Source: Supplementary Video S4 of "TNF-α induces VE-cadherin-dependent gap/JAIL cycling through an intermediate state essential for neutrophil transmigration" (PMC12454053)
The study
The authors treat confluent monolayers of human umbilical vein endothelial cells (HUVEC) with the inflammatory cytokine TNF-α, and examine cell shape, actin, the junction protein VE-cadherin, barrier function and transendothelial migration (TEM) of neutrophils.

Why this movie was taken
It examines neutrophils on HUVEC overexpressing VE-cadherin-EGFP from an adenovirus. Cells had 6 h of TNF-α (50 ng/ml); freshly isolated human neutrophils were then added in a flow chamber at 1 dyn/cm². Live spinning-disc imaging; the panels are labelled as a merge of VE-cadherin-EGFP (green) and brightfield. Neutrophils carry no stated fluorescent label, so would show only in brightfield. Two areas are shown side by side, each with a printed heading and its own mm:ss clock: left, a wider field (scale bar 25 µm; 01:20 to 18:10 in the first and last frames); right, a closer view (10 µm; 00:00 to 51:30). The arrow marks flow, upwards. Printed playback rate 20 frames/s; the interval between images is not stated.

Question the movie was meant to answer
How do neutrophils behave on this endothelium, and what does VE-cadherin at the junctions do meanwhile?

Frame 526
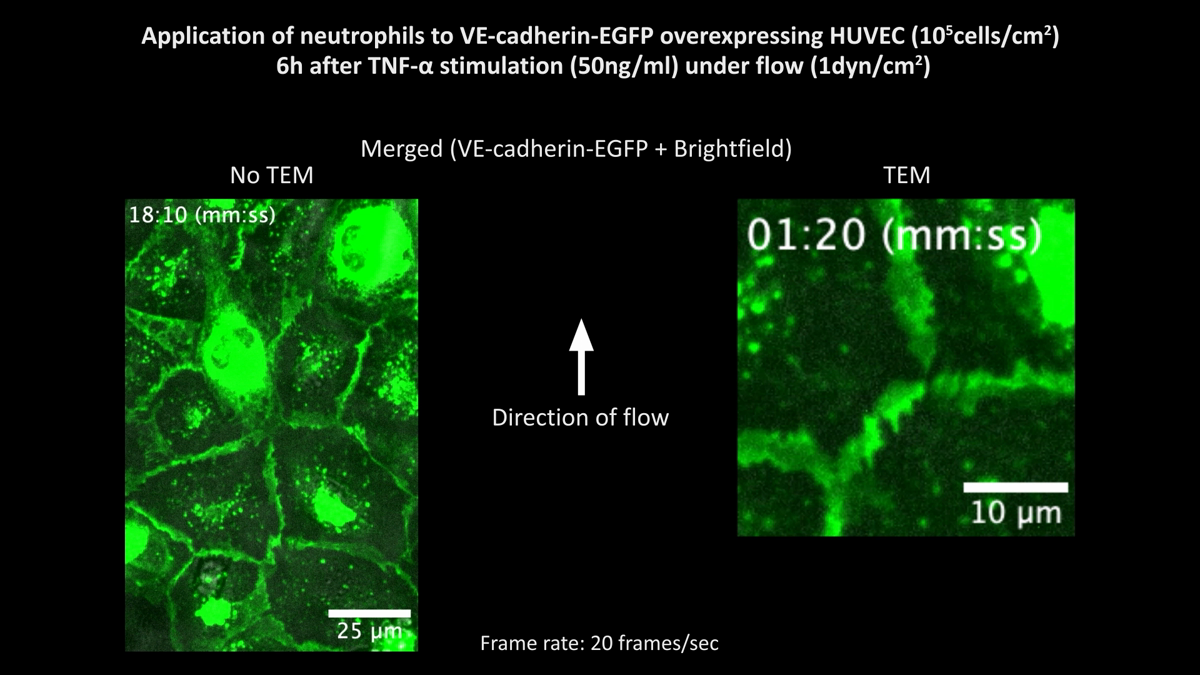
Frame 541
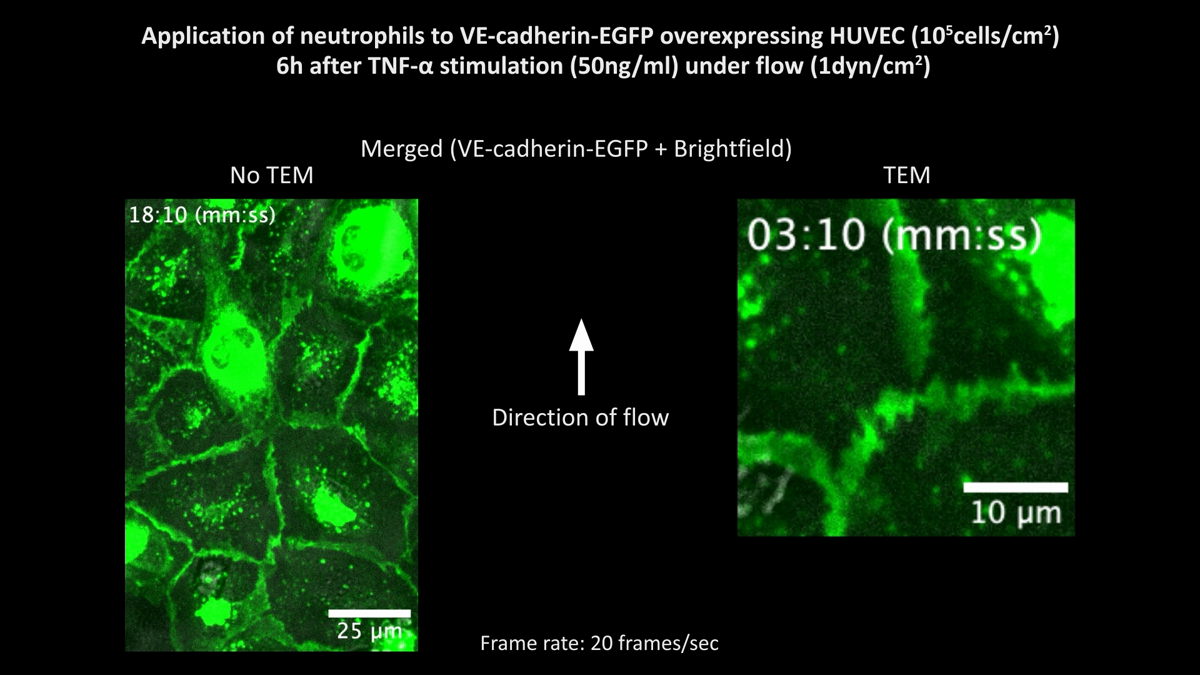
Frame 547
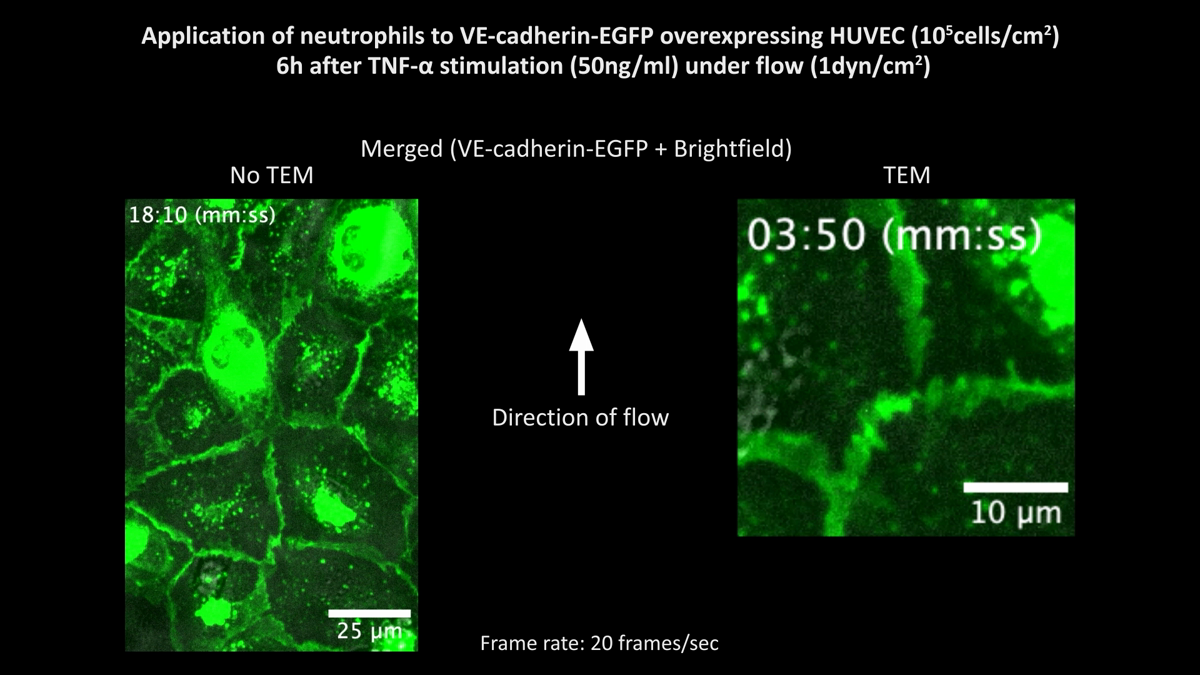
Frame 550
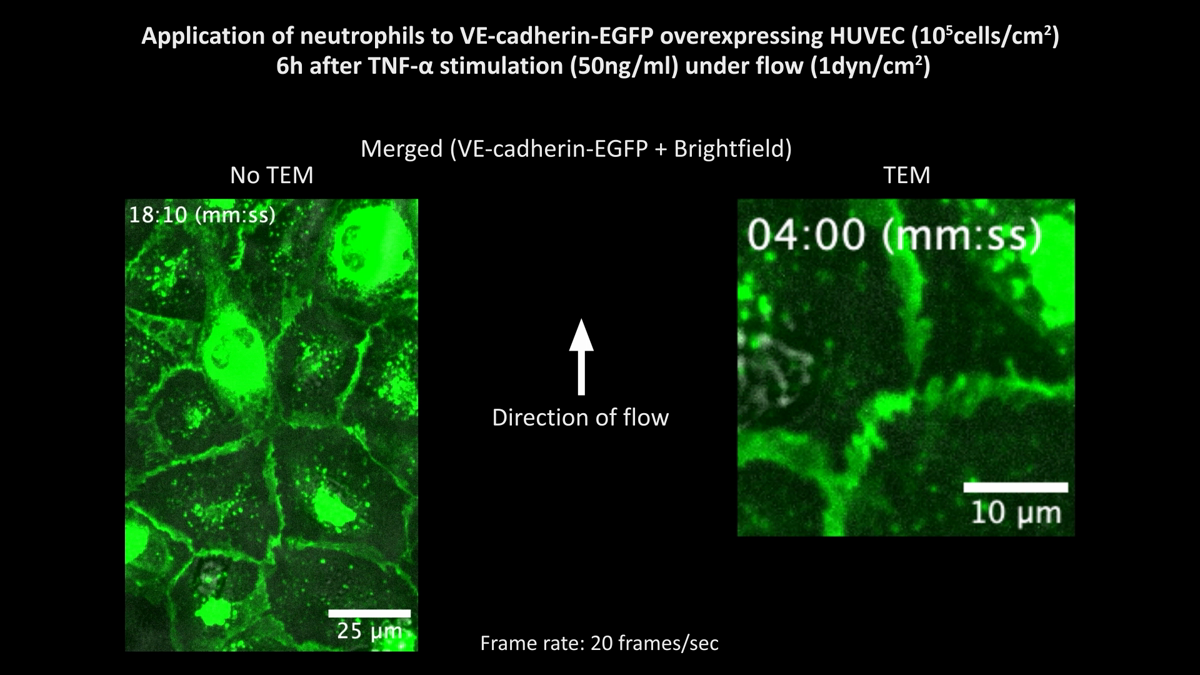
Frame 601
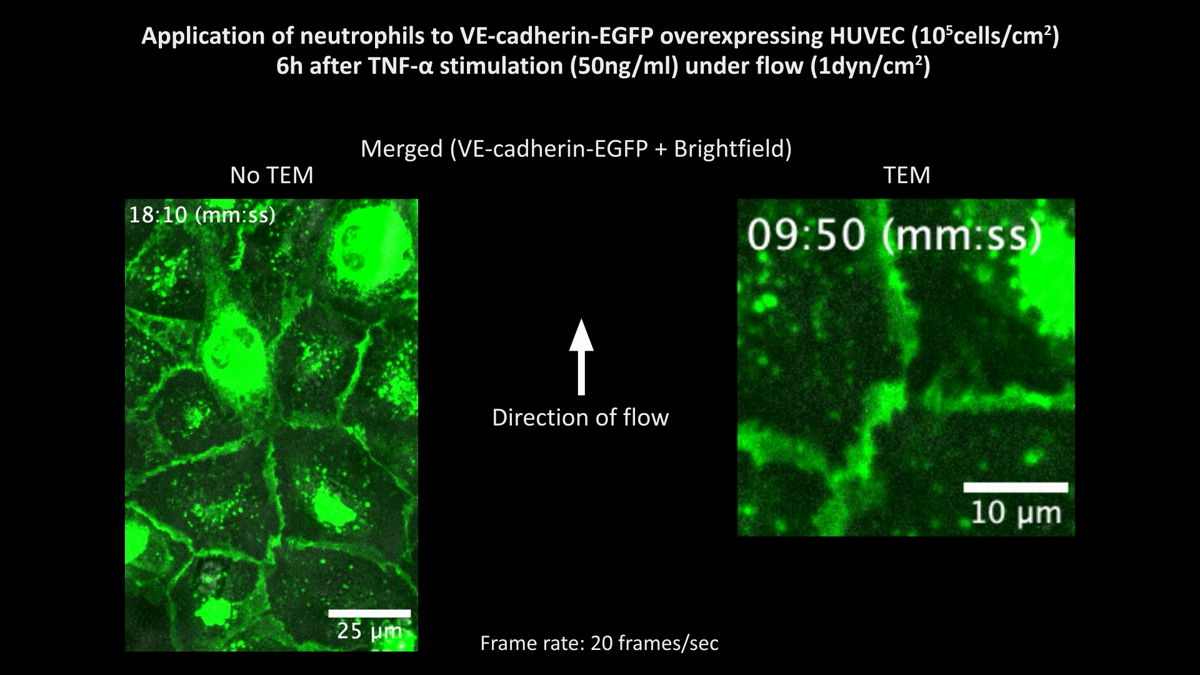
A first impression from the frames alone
A wide VE-cadherin band narrows to a line around the time a neutrophil crawls along it, and the first gap follows within minutes. Seen: the upper border carries a band about 3 µm wide at 00:00-01:20, is somewhat narrower at 04:00 and is a thin bright line at 06:40. The arrowed neutrophil passes this corner and follows the border between about 04:10 and 06:20. The adjacent space first appears at about 08:00. Known: neutrophil contact can cluster ICAM-1 and activate Rho GTPases, calcium signals and contractility. Inference: loss of cell overlap may have weakened the corner, so the gap called spontaneous could partly be a delayed response to the earlier visitor that did not cross. One neutrophil could then prepare a route for another. Narrowing had begun before the passage, so coincidence remains a strong alternative.

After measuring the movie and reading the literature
Junction band began thinning before neutrophil contact
One cell border did become thinner around the time one neutrophil crawled by, but most of its length was half thinned before contact, the stretch the neutrophil followed longest did not thin, and the nearby gap flickered before and long after, so this single event does not show that the neutrophil prepared an exit.

This is one visit to one border (n=1), and the cause cannot be tested: there is no sensor, blockade, actin marker or neutrophil-free VE-cadherin movie.

The border does lose its broad VE-cadherin band, from 2.4-2.9 to 1.5-1.85 µm between the first minute and 6-7.5 min; 16 of 20 sampled rows narrowed by over 20%. The drop is larger than any later one on the same segments.

The description needs three corrections. The neutrophil did not pass the corner: it met the upper border at about 05:00, and its edge stayed about 7 µm from the later gap. The gap did not begin at 08:00: a notch is present in one image at 01:17, flickers from 04:48, is wide from about 08:30 to 13 min, closes at 14 min, and then opens and closes until the crossing near 34 min. And the two panels are one field: the close view registers onto the wide one, with the left clock 70 s ahead, so the arrowed No TEM neutrophil is the visitor. The overview figures agree.

On timing, 13 of 16 narrowed rows were half-narrowed before contact, or 9 of 12 rows that were contacted; 3 of 16 were at or after it. This holds from a baseline taken after the focus loss, and at 10-12 of 16 if contact means within 3 µm. In the wide view the upper half of the border, followed longest, changed +8%, while the lower half changed -33%; five unvisited borders changed -18 to +6%.

Evidence against my reading: the visited lower half narrowed most of 15 borders; the top segment stepped down during contact; the middle and corner end narrowed while the neutrophil approached; the left border dipped briefly as it was crossed; and these cells are reported to have reduced junction dynamics.

Ordinary plaque and gap remodelling still fits best, at about 70%, and the source paper already proposes gap/JAIL cycling as what makes exit sites here. That the band is a JAIL plaque is inference. Flow onset is possible but the change was not field-wide.

That one neutrophil can help the next is in print: by filopodia and adhesion, without higher diapedesis efficacy, and by reinforcement after crossing. A visitor that opens a gap without crossing was not found in my searches, but it is not shown here either.

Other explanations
1. Contact drove narrowing and weakened the corner: about 12%. For: A's step during contact, 3 of 16 rows, the transient dip of the crossed left border, first rank of 15. Against: 13 of 16 rows earlier; longest-visited stretch unchanged; corner not touched.
2. Signal ahead of contact (approach, thin lamella below detection, soluble factor, or other neutrophils on the same cells): about 7%. For: B and C narrow during the approach. Against: B was 44% done with the edge 17 µm or more away, although focus may add to that. Not testable here.
3. Flow onset or injection: about 8%. For: narrowing follows the 01:20-02:20 focus disturbance; shear onset linearizes VE-cadherin within 20 min (PMC13137838). Against: not field-wide (-33 to +22%). That the disturbance marks injection is inference.
4. Focus change alone: about 3%. For: B's step at refocus. Against: 16 of 20 rows still narrow by over 20% from the post-refocus baseline.

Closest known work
Nearest, opened: PMC12454053 (source): gap/JAIL cycling makes exit sites, also in overexpressors. Same phenomenon; not aligned to an earlier neutrophil.
Opened: PMC10407253: first-wave neutrophils raise endothelial filopodia (JNK1-MARCKSL1), second wave settles near them and adheres more, diapedesis efficacy unchanged. Same idea; different mechanism, no VE-cadherin gap.
Opened: PMC8437435: junctional membrane protrusions are present at exit sites before adhesion; after one neutrophil crosses, dynamics rise and others follow. Differs: reinforcement follows a crossing, not a pass-by.
Opened: PMC13137838: shear onset linearizes VE-cadherin; no neutrophils.
Abstract openings only: PMC7815704 (JAIL review), PMC8121105 (T cells at tricellular junctions).
Left as new: only the untested idea that a visitor which does not cross opens a VE-cadherin gap; I did not find it in the searches made, and this movie does not show it.

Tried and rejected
Automatic segmentation of the wide view picked up puncta and a nuclear halo; its test (7 visited median -5%, 17 unvisited +3%, p=1.0) is not relied on. Replaced by 15 hand-traced borders, where visited includes floating or rounded cells, and no significance is claimed. The visited/unvisited split is therefore weak: 5 of 15 clearly unvisited.
Widths during the 32-40 min contacts (A up to about 4 µm) are probably contaminated by brightfield and by transmigration, so the second visits were not used as a test.
Contact distance depends on the brightfield threshold; I reran it at two thresholds and three distances (10-13 of 16). The corner distance was not rerun with the sensitive mask and may be somewhat shorter than 7 µm.

